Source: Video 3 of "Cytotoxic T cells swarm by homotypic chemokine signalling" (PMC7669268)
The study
The authors build "tumouroids", dense masses of tumour cells in collagen, and film mouse or human T cells in and around them to study how T cell populations move and interact at a target. In some experiments CTLs are also mixed into the tumouroid from the start.

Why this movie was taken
It looks inside a tumouroid with embedded CTLs. Green: OT1 CTLs, primary mouse T cells whose receptor recognises the ovalbumin peptide SIINFEKL on H-2Kb. Purple: cognate tumour cells, meaning cells presenting that peptide (elsewhere in the paper, mouse EL4 lymphoma cells pulsed with it; the caption does not name the line). Red: propidium iodide in the medium, which stains cells whose membrane is no longer intact. Single panel, 3D time-lapse, apparently shown as a projection. The printed clock (h:min:s) runs from 0:00:00 to 3:24:12. Scale bar 50 µm. The frame interval and CTL to tumour cell ratio are not stated for this movie.

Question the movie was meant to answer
What happens to the CTLs and the tumour cells inside the tumouroid over time, and does propidium iodide staining change?

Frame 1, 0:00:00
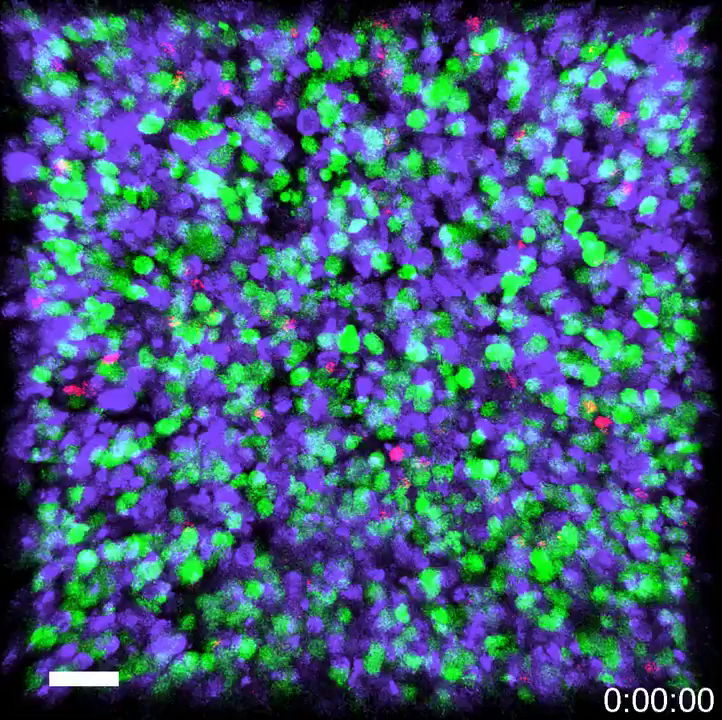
Cytotoxic T cells are packed in with the tumour cells they are built to kill, so almost every OT1 CTL has a target within a cell diameter or so. Each CTL's receptor recognises SIINFEKL held on H-2Kb. In other work, this recognition makes a crawling CTL stop, form a synapse and release perforin and granzymes, which trigger the target's death over minutes to hours. Activated CTLs can also secrete chemokines such as CCL3 and CCL4 that draw in other T cells. With CTLs already inside the mass, the movie bypasses infiltration and asks how they arrange themselves and whether tumour cells die; propidium iodide reports only the late step, when a membrane has failed and dye reaches nucleic acid.

At this point most cells of both types exclude the dye. The CTLs are spread through the whole mass, mostly as separate, rounded cells with a few small groups, and tumour cells fill most of the space between them. Only scattered cells or fragments carry propidium iodide, a low baseline that may include cells damaged during preparation. Where CTL and tumour signals coincide, the projection may simply stack cells at different depths, so overlap does not prove a synapse. Clock zero marks the start of filming, and recognition may already have begun.

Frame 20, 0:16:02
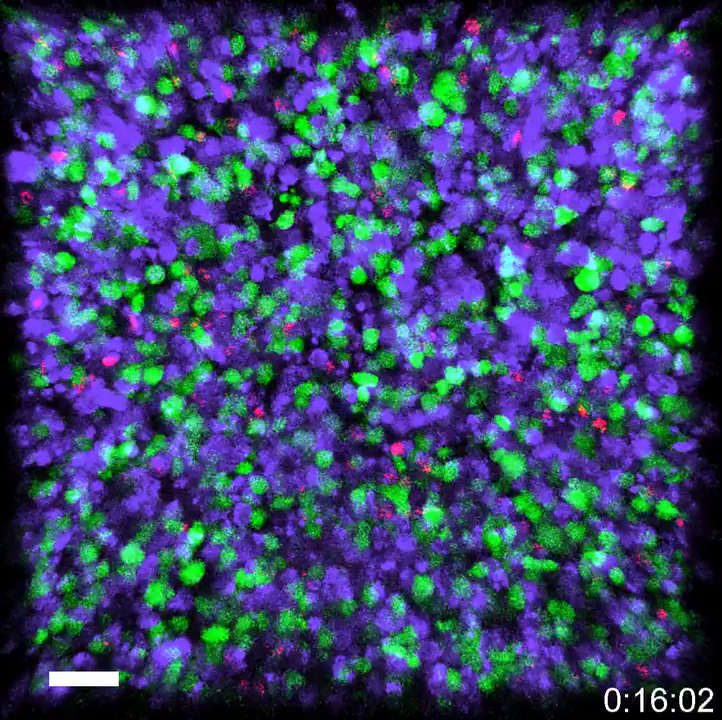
The CTLs are mobile even inside this packed mass, and killing is at most just becoming visible. Some are crawling: near the centre, one bright CTL that can probably be followed throughout changes shape and shifts roughly 30 µm in 16 minutes, about 2 µm/min, while other rounded CTLs barely move. This mix would fit some cells still searching and others halted by SIINFEKL recognition, though crowding or poor health could also hold a cell still. The CTLs remain dispersed, with no clear gathering into larger clusters.

Propidium iodide now marks somewhat more small spots, while several of the cells stained at the start persist, so dead cells are accumulating slowly. Perforin and granzymes from CTLs are the likely cause of some new deaths, but background death would look similar, and the projection does not show which cell type each spot belongs to. Most tumour cells still exclude the dye. The CTL signal looks sparser and dimmer, which could reflect bleaching or movement in depth rather than CTL loss.

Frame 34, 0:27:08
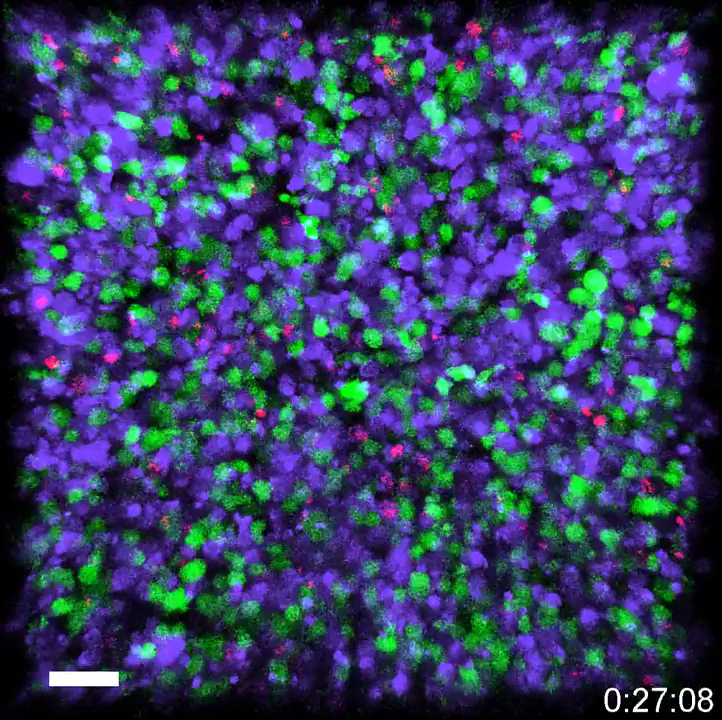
The CTLs are still mainly searching and making local contacts, but one encounter now looks like a kill. A CTL that crawled in beside small CTL-labelled fragments rounds up by about 0:17. Propidium iodide first appears weakly beneath it around 0:17 to 0:18, at a site that was unstained earlier. By 0:25 the CTL has stretched and moved off about 10 µm or more, leaving a stained cell behind that is still stained at 0:27. Arrival, arrest, membrane failure and departure in that order fit perforin delivery. Dye entry within minutes would be fast for granzyme-driven death, so direct perforin leak is possible, and so is a cell already injured. Tumour label at the site is weak and depth is hidden, so the victim's identity is uncertain.

The central CTL moves only about 12 µm, mostly before 0:23, then nearly stays put as a compact, bright body, perhaps with a neighbour. That would fit a CTL halting on SIINFEKL, though crowding could also slow it.

Toward one side of the mass, several CTLs lie closer together. Chemokine-driven clustering is possible, but chance crossings and stacking in depth remain plausible. Elsewhere most tumour cells still exclude the dye, so membrane failure remains sporadic.

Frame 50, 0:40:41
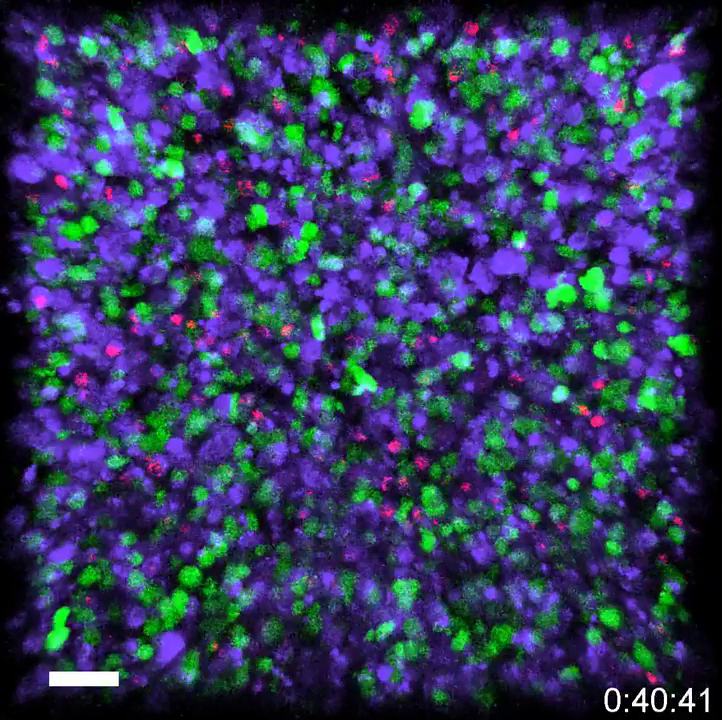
The CTLs are still in a cycle of pausing, changing shape and moving on, with no stable large clusters yet. The central CTL stays almost in place until about 0:33, then shifts only some 12 µm while changing from compact to elongated. A cell that remodels its shape is unlikely to be simply trapped or dying, so engagement with a target is plausible.

The loose group noted earlier has partly opened up, leaving a tighter knot of two or three bright CTLs beside more scattered neighbours. This weakens the case for early, lasting recruitment.

One rounded CTL lies over a speckled propidium iodide patch, then moves roughly 20 µm away, and by about 0:38 the patch lies uncovered behind it. That patch was already stained by about 0:16, before this CTL covered it, so the CTL probably crossed or probed a dead cell rather than killing it. The small cell that became stained beneath a departing CTL by 0:25 stays stained, so its membrane failure was lasting.

Stained cells become modestly more frequent, so detectable death rises slowly, and most tumour cells still exclude the dye.

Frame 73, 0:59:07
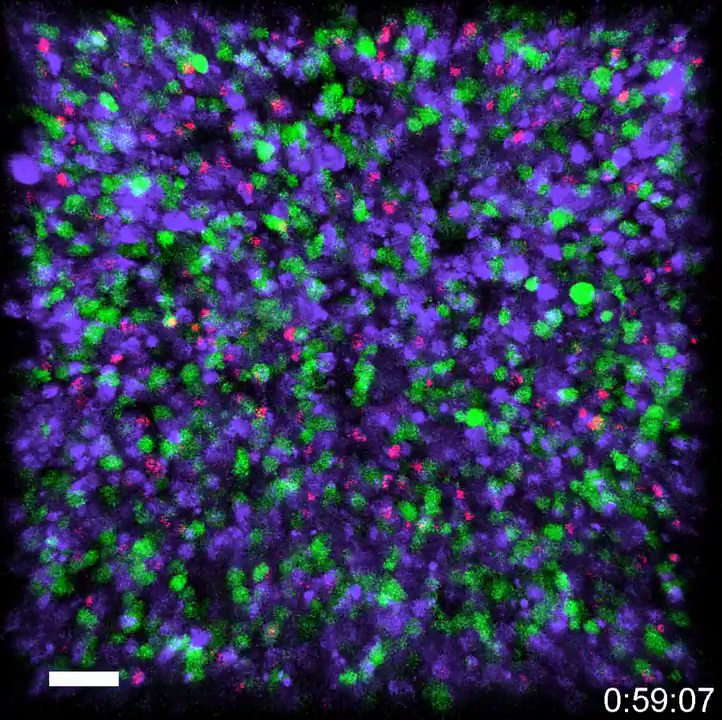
CTLs now hold their positions for longer, though these are individual arrests rather than stable clusters. The central CTL stays within about 10 µm for nearly the whole interval. By 0:59 its signal is longer and dimmer, and may include a neighbour. Sustained SIINFEKL signalling could produce this arrest, although crowding remains possible.

The tight knot of bright CTLs gives way by about 0:53 to one rounded CTL that then stays put, with a dimmer CTL-labelled body against it, while its other neighbours move off or are hidden in depth. This further weakens the case for lasting recruitment of many cells.

The CTL that left the stained patch at about 0:38 now sits almost still beside the small cell that became stained under a different CTL by 0:25. From about 0:53 it lengthens and shifts roughly 10 µm to overlap that cell. Because the cell was dead well before this contact, the CTL is probably feeling over a corpse, or holding a live target hidden beside it.

Stained cells become some 30 to 40% more frequent in this interval, the fastest accumulation so far. The new ones are scattered through the mass rather than concentrated in one place, so there is no local wave of killing. Most tumour cells still exclude the dye.

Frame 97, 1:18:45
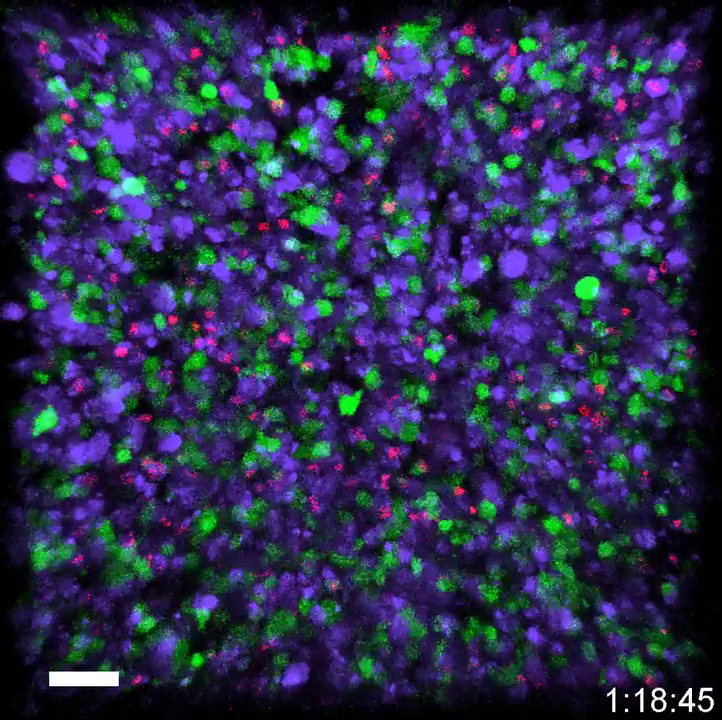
Some CTLs are now moving on from their contacts. Probably the same CTL seen earlier overlapping a propidium iodide spot keeps that position until about 1:12, then shifts some 20 µm away by 1:18. The stained spot stays behind, and a second cell, already stained before 0:59, lies close beside it. The parting makes it less likely that the stained cell was the CTL itself. Other work links target death to synapse release, freeing the CTL to find another target, but this cell had been stained since about 0:25, long before the overlap. The CTL was therefore leaving a corpse it had lingered at, and the frames do not show that it made it.

The central CTL creeps about 20 µm while its outline turns compact, then angular, so its arrest was not permanent. A large, round CTL elsewhere shifts only a few micrometres, with tumour-cell signal along one edge, so it may be held at a target. Arrest and motility still coexist.

Small CTL groups appear, but lasting recruitment remains unproven. Stained cells become more frequent, though more slowly than in the previous interval, while most tumour cells still exclude the dye.

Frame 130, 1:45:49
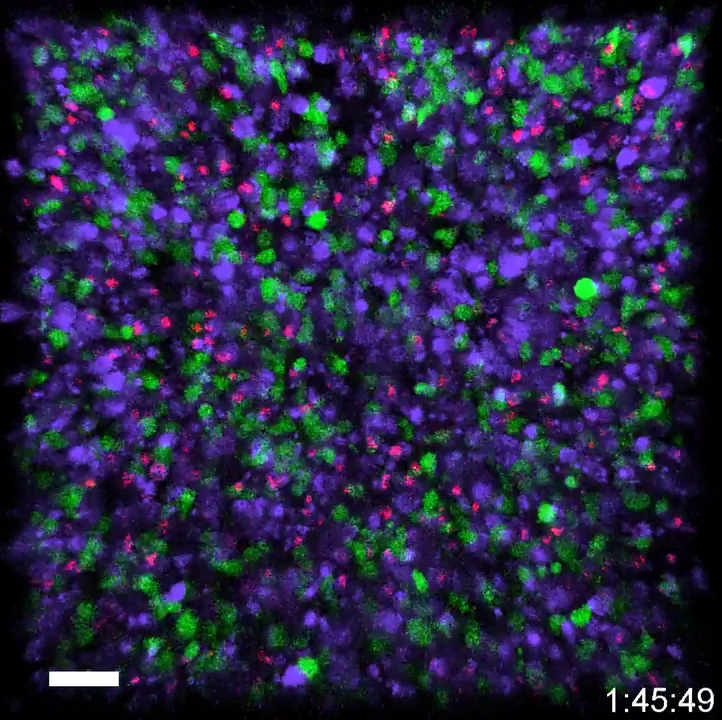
The CTLs keep alternating between arrest and movement, while more cells take up propidium iodide without any wave of death. The central CTL shifts about 25 µm by 1:27, then holds position, elongating before it rounds up by 1:42. At 1:45 only a dim CTL signal remains there. It may have moved in depth or lost its label; no propidium iodide signal at that spot shows it died. The large round CTL shifts only a few micrometres but briefly becomes lobed, so it is probably alive and held in place, or touched by a neighbour.

In the upper left of the mass, one cell that was bordered by a CTL at 1:18 stays stained after that CTL leaves. A CTL overlaps it briefly at 1:42, when it is already dead, so overlap alone cannot identify a killer. A few faintly stained cells nearby brighten, probably as dye binds more nucleic acid. CTL groups remain loose, without clear lasting recruitment, and most tumour cells still exclude the dye.

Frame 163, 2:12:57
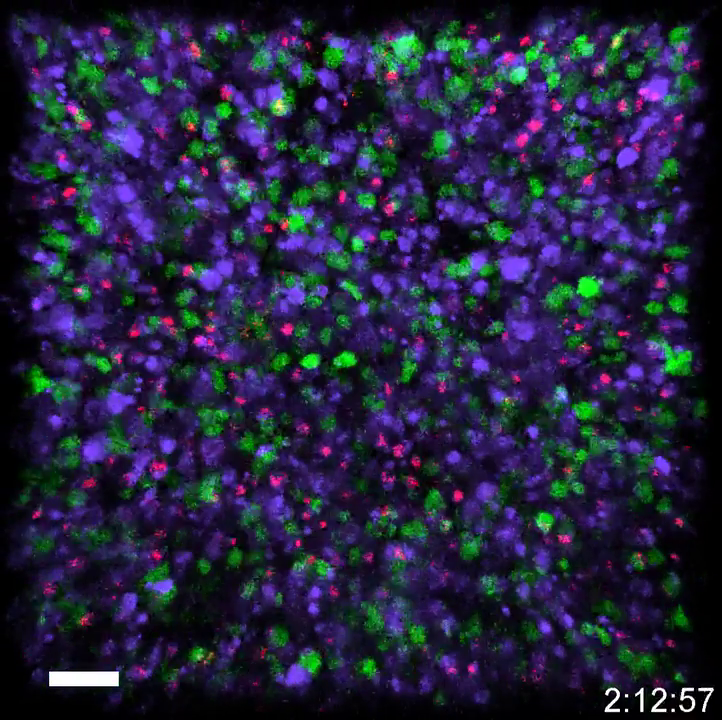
The CTLs keep individual footholds rather than gathering, and death still accumulates slowly. A bright CTL reappears at the central CTL's last position by about 1:49, then stays within roughly 10 µm. If it is the same cell, the earlier dimming was probably movement in depth, not label loss. A second CTL, only dimly visible there at 1:45, brightens about 25 µm away by 1:54, beside a cell that was already stained. Both CTLs remain at 2:12, but this spacing is too wide to show contact or recruitment between them. The large round CTL stays arrested.

Near the mass's lower edge, a CTL and a bright tumour cell stay side by side, their centres about 13 to 16 µm apart, and the tumour cell excludes propidium iodide throughout. If they truly touch, contact alone has not produced membrane failure. In a collagen culture of OT1 CTLs with other tumour lines, most single encounters also left the target alive, and killing often needed repeated hits [PMC8410835].

In the upper left, another CTL elongates, rounds up and shifts about 25 µm, overlapping a propidium iodide spot by 2:12. That spot was already stained, so this CTL probably met a corpse. Stained cells increase modestly at most, and most tumour cells still exclude the dye.

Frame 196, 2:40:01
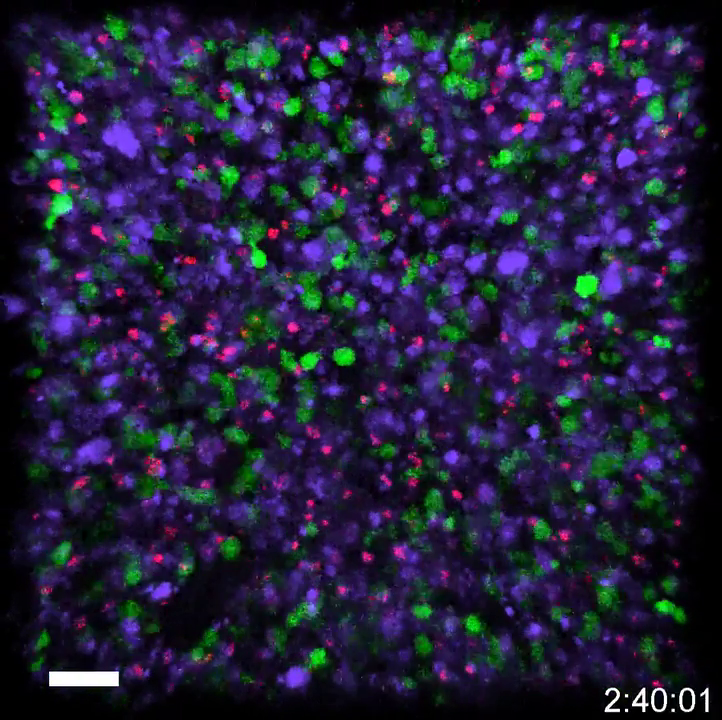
The CTLs still divide between long arrests and fast crawling. The central CTL and its neighbour have now held position for about 45 minutes. At about 2:31 to 2:35 their centres come within roughly 16 µm and their edges almost meet, then they return to about 26 µm, so they probe locally without pairing up. Near the left edge, a bright CTL appears to cover about 25 µm in about four minutes, trailing a thin tail that is probably its uropod, the rear of a polarised crawling T cell. It arrives beside an already stained corpse.

In the upper left another CTL rounds up by about 2:26, then creeps some 12 to 15 µm by 2:40, tethered by a neck to a dimmer CTL-labelled region, either its own uropod or a neighbour. It settles beside a cell that already carried faint propidium iodide by about 2:15, before this CTL arrived. That dye is weak and patchy, so membrane damage there began without this contact.

The CTL overlapping a stained spot nearby stays until about 2:31, then appears unstained beside it, supporting the view that it met a corpse. The lower-edge CTL separates to about 20 µm from its tumour cell, which still excludes dye, so that encounter has not visibly killed. Overall, stained cells become only slightly more frequent.

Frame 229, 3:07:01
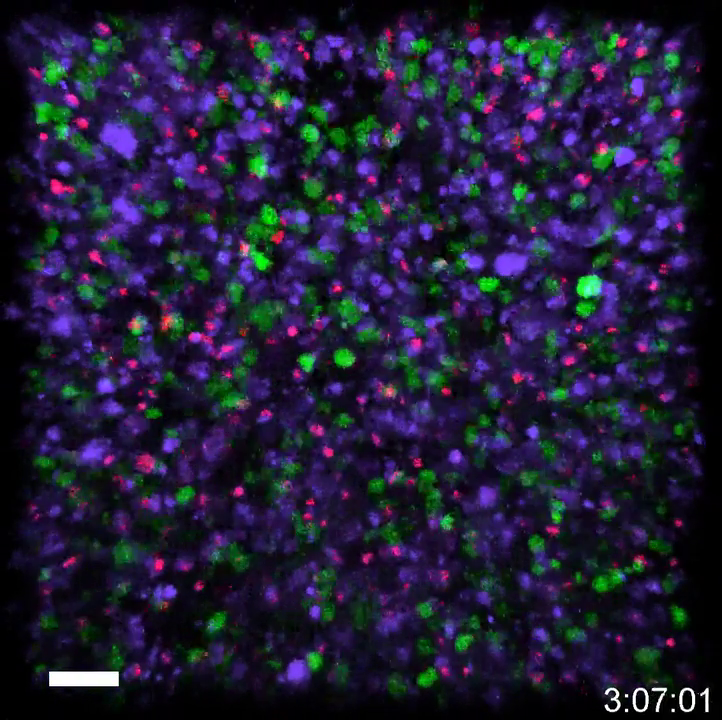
CTL contacts are lasting longer, but the frames do not tie a new death to any one of them. The upper-left CTL stays within roughly 10 µm of its 2:40 position, beside the faintly stained cell it settled against. By about 2:48 that cell's propidium iodide signal has roughly doubled, and it stays bright at 3:07. The CTL may be finishing off a damaged cell, but staining began before it arrived, so further leakage, an earlier attacker or movement in depth would look the same.

The large, arrested CTL, which has kept a dim CTL-labelled body beneath it for two hours, gains company. One CTL touches it briefly at about 2:48, and one lies against its opposite side at 2:53, then about 25 µm away by 2:58. Another approaches from below from about 2:54 and lies against it by 3:07. Division is unlikely to explain these neighbours, since the large cell does not shrink.

The left-edge CTL leaves its corpse by about 2:47, so a dead cell did not hold it. The central pair remains arrested about 27 µm apart, and the lower-edge tumour cell still excludes dye despite its CTL lying close again. Overall staining does not clearly rise.

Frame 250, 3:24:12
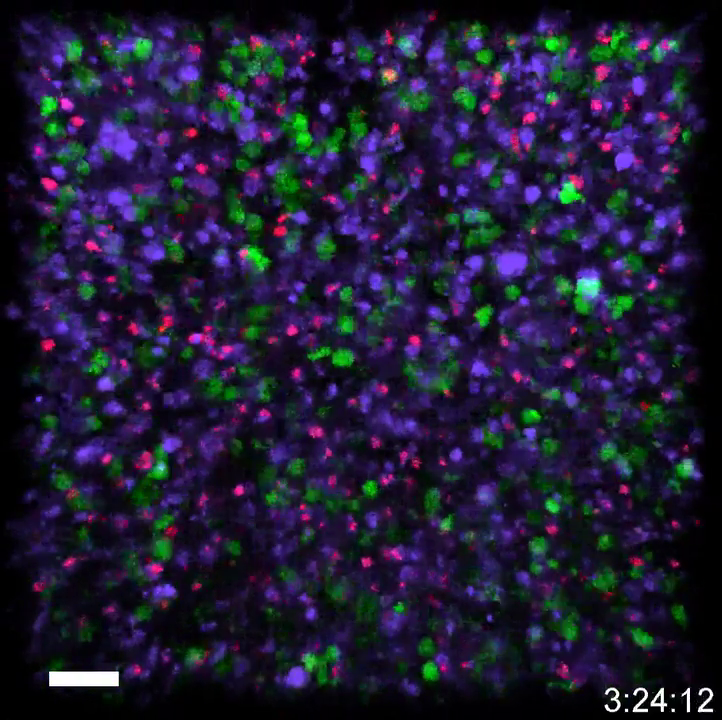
By the end, the CTLs are still holding and crawling as individuals, and dead cells have accumulated gradually. The upper-left CTL remains against its brightly stained neighbour, so a failed membrane has not sent it away. Because that cell was stained before the CTL came, the stay cannot be timed from a kill, and an unseen live target may hold the CTL there. The central CTL holds its place. Its neighbour fades by about 3:12, and a CTL, perhaps the same cell, reappears at about 3:19 and lies roughly 17 µm away by 3:24.

Near the left of the mass, an elongated CTL crawls about 45 µm between 3:18 and 3:24, some 7 to 8 µm/min, squeezing past a tumour cell to end beside an already stained one. Fast migration therefore persists after more than three hours among targets. The large arrested CTL keeps the CTL below it, and tumour-cell signal now covers much of it from the opposite side, so it may be a CTL-tumour pair or cells stacked in depth. The lower-edge tumour cell still excludes dye.

Over 3.4 hours stained cells become roughly three to four times as frequent, most of the rise falling before about 1:45, while most visible tumour cells exclude dye. CTLs form no large lasting cluster here. Without a control lacking CTLs, their share of the killing remains unknown.

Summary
OT1 CTLs recognise SIINFEKL on H-2Kb. In other work, that recognition halts them and triggers perforin and granzyme release; propidium iodide then reports cells whose membranes have failed. At 0:00 both populations are intermixed, with few stained cells. Individual CTLs alternate between crawling and arrest throughout. The central CTL moves about 30 µm by 0:16, arrests around 0:59, creeps on by 1:18, and a CTL that is probably the same cell holds its place from about 1:49. Another crawls about 45 µm between 3:18 and 3:24. Small CTL knots form and loosen by 0:53. Stained cells become about three times as frequent by 1:45, with the steepest rise around 0:40 to 0:59, then increase slowly to 3:24. The clearest kill-like sequence comes early: a CTL rounds up at about 0:17 on an unstained site, dye appears beneath it within minutes, and it leaves a stained cell behind by 0:25. Most other close encounters involved cells that were already stained.

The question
Partly answered. CTLs remain motile but arrest repeatedly, without forming a large lasting cluster. Propidium iodide staining does change: stained cells become roughly three to four times as frequent from 0:00 to 3:24. Some early ones may have been hidden by brighter labels, but the rise is similar where the surrounding brightness is matched, so it is probably real. Meanwhile the CTL signal falls by about two thirds and the tumour signal by just over half, smoothly and fastest at the start. Bleaching fits best, but cell loss or movement in depth could contribute, so survival cannot be read from dye exclusion alone. The movie supports one plausible kill, at 0:17 to 0:25. It cannot assign most deaths to CTLs, because it has no CTL-free or non-cognate control and projection obscures contact.

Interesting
1. CTLs linger at dead cells. The cell stained by 0:25 is overlapped by a second CTL from about 0:53 to 1:12, and the upper-left CTL stays from about 2:28 to 3:24 beside a cell already faintly stained at 2:15, whose dye roughly doubles by 2:48. Corpses may keep presenting peptide, or hidden live targets may hold the CTLs. That dye came first is fairly certain; the reason for staying is not. Calcium reporters and single-plane imaging would show whether signalling continues.

2. Close company often does not kill. At the lower edge a CTL sits within about 13 to 20 µm of one bright tumour cell from about 1:45 to 3:24, and that cell never takes up dye. Resistance, lost peptide, an exhausted CTL or a gap in depth could explain this. In OT1 CTLs with other tumour lines, most single contacts also left the target alive [PMC8410835]. The exclusion is clear; true contact is uncertain. Caspase-3 or calcium reporters in the target would reveal sublethal hits.

3. One bright, round CTL stays nearly fixed from about 0:53 to 3:24, with a dim CTL-labelled body against it and tumour signal at its edge from 0:56, spreading over it by the end. A stable CTL-tumour pair, tumour membrane taken up by the CTL (trogocytosis), or stacking could explain this. Arrest is fairly certain, engagement is not. Z-sections with separate membrane and nuclear labels, and unpulsed targets, would test antigen-driven arrest.

